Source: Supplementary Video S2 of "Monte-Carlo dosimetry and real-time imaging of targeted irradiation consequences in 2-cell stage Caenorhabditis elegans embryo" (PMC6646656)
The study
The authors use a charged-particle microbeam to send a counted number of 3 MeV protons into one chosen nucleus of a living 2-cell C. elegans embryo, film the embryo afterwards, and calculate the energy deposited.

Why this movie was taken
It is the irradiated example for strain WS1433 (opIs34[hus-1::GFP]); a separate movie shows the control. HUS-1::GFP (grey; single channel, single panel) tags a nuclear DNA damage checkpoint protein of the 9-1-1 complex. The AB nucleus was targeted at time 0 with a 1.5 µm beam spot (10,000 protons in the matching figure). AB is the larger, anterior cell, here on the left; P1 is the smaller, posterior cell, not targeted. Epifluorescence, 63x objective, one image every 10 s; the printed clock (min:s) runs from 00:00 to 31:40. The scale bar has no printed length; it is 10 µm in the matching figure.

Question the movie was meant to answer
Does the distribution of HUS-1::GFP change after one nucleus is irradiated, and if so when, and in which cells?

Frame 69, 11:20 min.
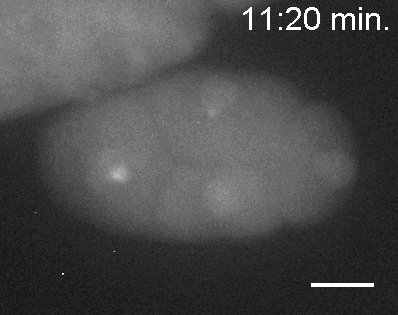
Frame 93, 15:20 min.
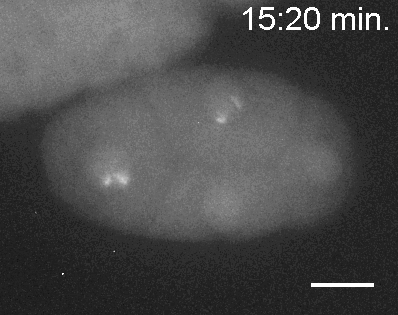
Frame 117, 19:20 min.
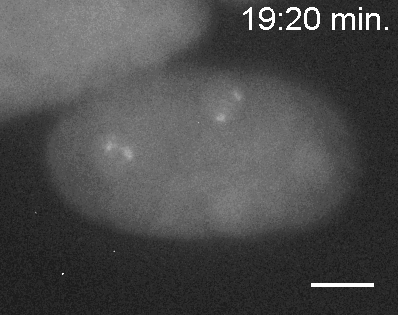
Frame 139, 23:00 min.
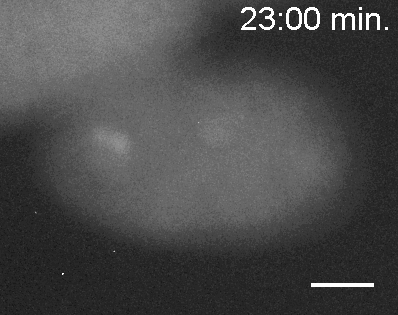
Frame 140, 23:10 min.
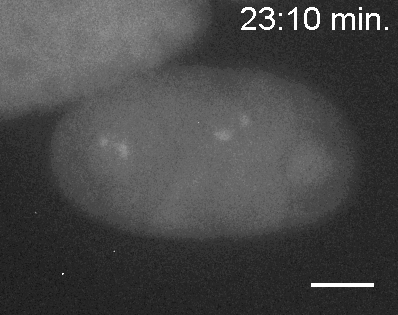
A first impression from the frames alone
Each sister carries two damage sites with a nearly fixed spacing of 3-4 µm. Seen: ABa resolves into two sites by about 14:00, and ABp has one site at each side of its nucleus. Both pairs keep roughly the same separation for many minutes, and AB itself briefly showed two sites at a similar spacing (02:00-02:40). Known: maternal and paternal chromatin can occupy separate parts of the nucleus in the earliest C. elegans embryos. Inference: one small beam spot may have hit both parental groups, so each sister inherits one maternal and one paternal damaged cluster. Alternatives are two damaged chromosomes, two ends of one stretched segment, or clustering of many breaks into two repair centres. The similarity between sisters makes random scatter less attractive.

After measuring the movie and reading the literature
Each sister nucleus keeps two main damage spots
In one two-cell worm embryo whose front nucleus was hit by protons, both daughter nuclei show two main damage-protein spots, about 3 micrometres apart in one and 4 in the other, as the paper's own figure already shows, and nothing tested here links the two spots to the mother's and the father's chromosomes.

Two limits come first. Only one irradiated HUS-1 embryo is available, so nothing here can say how often daughters carry two sites. And no label marks parental origin, so the test that the first reader's interpretation needs cannot be run.

What is seen: in 2 of 2 AB-daughter nuclei, two HUS-1::GFP sites dominate. In 19 of 19 sampled frames from 83 to 137 even the weaker site is above anything in the untouched EMS and P2 nuclei (a check against); the control embryo has no such pair. ABp has its two from about 09:30, but ABa is one mass that resolves only at 12:40-13:40, later than stated.

Spacing is 3.05 µm (SD 0.30) in ABa and 3.85 µm (SD 0.34) in ABp over nine minutes. Against a common fixed spacing: ABp is wider in 53 of 54 frames, both spacings drift slowly, and the ABa pair rotates by about 55° while the ABp pair hardly turns. All values are projections. The double spot in AB is faint, clear in three frames, about 3 µm apart.

Similar spacing does not argue against scatter. Random pairs in nuclei of this size differ by 0.85 µm or less in 33-51% of cases, and homologous loci are randomly spaced up to the 8-cell stage. This removes the main support for the parental reading without excluding it.

The plainer account, still inference, is damage to a few replicated chromosomes that were pulled unevenly through a bridged division and then gathered in a few clusters. Bridges or tails between AB daughters occur in 2 of 2 irradiated movies with other labels and in 0 of 1 control. In ABp the first, strongest HUS-1 site lies at the nuclear edge, 25-43° from the line to its sister, in 7 of 7 time points. ABa gave no such result (0 of 7; its centre fit is unreliable), so this rests on one nucleus. No bridge is visible in the HUS-1 movie. The signal between paired sites is about what two blurred spots predict, which gives no support to one stretched segment but could miss a thin link.

The finding is ordinary for this paper: Figure 4 marks two foci in each sister at 18:00 and 20:00, and the text says that foci number varies among nuclei. What is left is a measured spacing in one embryo. The deciding experiment is parent-specific chromatin labels, imaged in three dimensions with HUS-1, in many embryos.

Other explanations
1. One maternal and one paternal damage cluster (first reader): about 6%. The deciding test, a parent-specific label, cannot be run. FOR: faint double spot in AB, about 3 µm, in 3 frames; separation of parental chromatin until the four-cell stage is in the title of Bolková & Lanctôt 2016, cited in a check, not read. AGAINST: different spacing and rotation in the two sisters; paper reports variable foci number. Different spacing weakens but does not exclude it. Homologous loci are randomly spaced up to the 8-cell stage, which tests single loci, not whole parental sets.
2. Unrelated damaged positions that happen to be two in each sister (chance spacing): about 20%. Simulation: random pairs in nuclei of radius 2.9-3.3 µm fall within 0.85 µm of each other in 33-51% of cases, so similar spacing is not evidence against scatter. The number two is not tested by this.
3. Two ends of one stretched segment: about 10%. AGAINST: signal at the saddle between the sites is near the value two separate blurred spots predict (ABa 16.8 vs 14.3; ABp 2.1 vs 1.4 above haze). A faint, thin link would not be detected. FOR: in the two sibling irradiated movies nuclei are drawn out.
4. Centrosomes or other non-chromatin bodies: about 4%. AGAINST: no such sites in EMS, P2 or the control; ABa spacing stays about 3.1-3.6 µm after haze loss. No centrosome marker here.

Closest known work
Nearest: PMC6646656 (opened, source): same embryo, same two foci per sister in Figure 4. Left as new: only the measured projected spacing and its drift in one embryo. 
PMC5473868 (opened): distances between one pair of homologous loci are random until the 8-cell stage and change sub-diffusively (exponent about 0.4); undamaged loci in 3D, not damage foci. 
PMC7544505 (passages read): parental chromosomes merge into one nucleus at the two-cell stage in wild type; cites Bolková & Lanctôt 2016, which was not found by search and not read. 
PMC3285610 (passages read): anaphase bridges in lem-3 mutant embryos after irradiation; 91% of wild-type embryos from irradiated mothers segregated normally, at a different exposure; no HUS-1 imaging in the passages. 
PMC11592019 (passages read): review of C. elegans microbeam work, cites the source. 
PMC10941459 (passages read): parent-specific chromosome tracing, a method to test origin.

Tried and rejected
Placing sites in a nuclear frame: usable for ABp, unstable for ABa. First-focus direction: met in ABp (7/7 points), not in ABa (0/7, unreliable). Third ABa site: not above the range of undamaged nuclei. A link between the sites: not above two-spot blur. First detector comparison mixed single-frame and 3-frame values; redone like for like. First scale-bar attempts failed, solved in a check. Fig. S2 image could not be opened. Published mobility values are in a plot and in 3D, so only the trend was compared.

